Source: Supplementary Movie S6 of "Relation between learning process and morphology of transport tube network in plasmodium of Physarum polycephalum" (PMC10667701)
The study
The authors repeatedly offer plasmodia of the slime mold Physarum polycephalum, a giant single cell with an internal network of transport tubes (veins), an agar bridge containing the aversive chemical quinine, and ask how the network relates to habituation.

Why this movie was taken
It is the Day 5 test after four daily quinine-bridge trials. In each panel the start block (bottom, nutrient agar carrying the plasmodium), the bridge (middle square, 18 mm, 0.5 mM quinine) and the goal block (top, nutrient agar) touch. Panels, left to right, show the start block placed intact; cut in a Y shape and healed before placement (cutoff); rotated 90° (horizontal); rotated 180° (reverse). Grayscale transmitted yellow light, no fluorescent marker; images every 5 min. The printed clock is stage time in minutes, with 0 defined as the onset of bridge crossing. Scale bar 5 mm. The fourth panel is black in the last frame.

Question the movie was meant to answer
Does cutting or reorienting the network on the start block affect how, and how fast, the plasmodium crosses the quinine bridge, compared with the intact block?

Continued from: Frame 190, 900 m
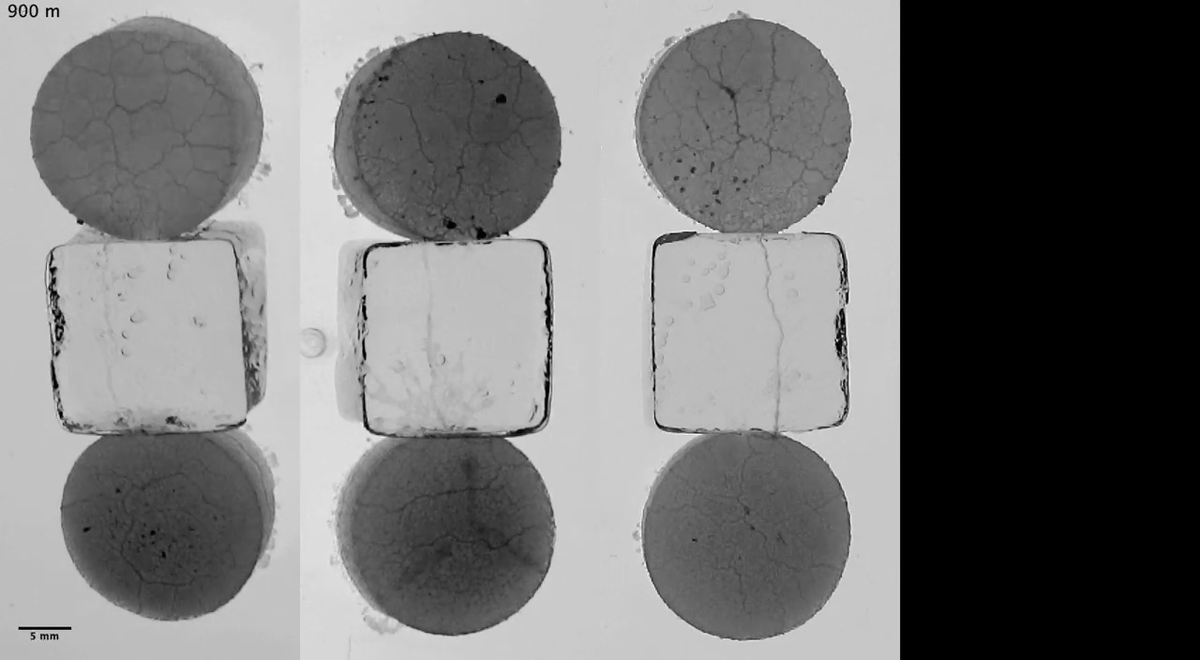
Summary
Each plasmodium is one multinucleate cell whose contractile veins, in Physarum generally, shuttle cytoplasm and supply its advancing fronts. By 75 min the intact, cut and horizontal cells had sent fans about halfway across the quinine bridge, with start-block veins converging on the contact. The intact cell reached the goal by 140 min, the horizontal cell by 170 min, and the cut and reversed cells between 185 and 195 min. The reversed cell travelled alongside the bridge and fanned onto its top only near the goal.

The cells then spread over the nutrient goal while their bridge networks shrank to one or few lines, probably because flow sustains used tubes and others are withdrawn. The late-arriving cut and reversed cells advanced without pausing and had filled or nearly filled their goals by 435 min. The intact and horizontal cells advanced in surges separated by rests, finishing by about 590 and 640 min. Afterwards the remaining cells rebuilt their vein meshes and extended small rim lobes. Transient dense knots, first seen on the intact start block at 315 min, spread to the cut and horizontal cells. The reversed record ends after 555 min.

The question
The movie answers this partly. Cutting or reorienting the network did not prevent crossing: all four cells had reached the goal by 195 min. In the study's earlier quinine record, the Day 1 cell entered the goal only between 485 and 560 min and the Day 4 cell by 185 min, so the altered cells still behaved like habituated ones. Route and timing differed. The horizontal cell rerouted its veins and was about 30 min later than the intact cell. The cut cell kept pace until a stall at about 110-145 min. The reversed cell moved at a similar speed but took the side route and lost time at the far corner. In the quinine-free Day 5 record the cut cell reached the goal by 90 min, before the intact one, so cutting alone need not slow crossing; an interaction with quinine, or chance, could explain the stall. The side route also changes the path and possibly the quinine exposure. With one cell per treatment, neither the ranking nor an effect on habituation can be established.

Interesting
First, crossing order did not predict colonisation, and the fronts moved differently. The cut and reversed fronts advanced continuously at about 3-5 mm/h, whereas the intact and horizontal fronts surged about every 60-90 min, with thickened rims between surges. The pattern is clear, the cause uncertain: cytoplasm supply against a stiff margin is one possibility. The quinine-free intact front also slowed intermittently, so quinine may not be required. Replicates matched for biomass, with flow tracking, would test it.

Second, dense knots appear and vanish within 15-20 min in the cut cell and also form in the intact and horizontal cells. Similar knots form in the quinine-free Day 5 intact cell, so they are not specific to quinine. They are probably swollen cytoplasm held by local stiffening, though early sclerotium-like or nutrient responses are possible. Confidence is high that they are reversible, low on cause. Faster imaging, actin labelling and fresh nutrient would help.

Third, bridge tubes wane after crossing here: the intact and cut lines become pale, and only the horizontal trunk stays distinct to 900 min. In the quinine-free Day 5 record, stout tubes remain on the bridge and thicken again after about 500 min. Quinine may therefore discourage the cell from keeping a link between food blocks even when it no longer delays crossing. Confidence is low because cells are few and flow is unseen. Tracer particles, or replacing the bridge with plain agar after crossing, would test this.

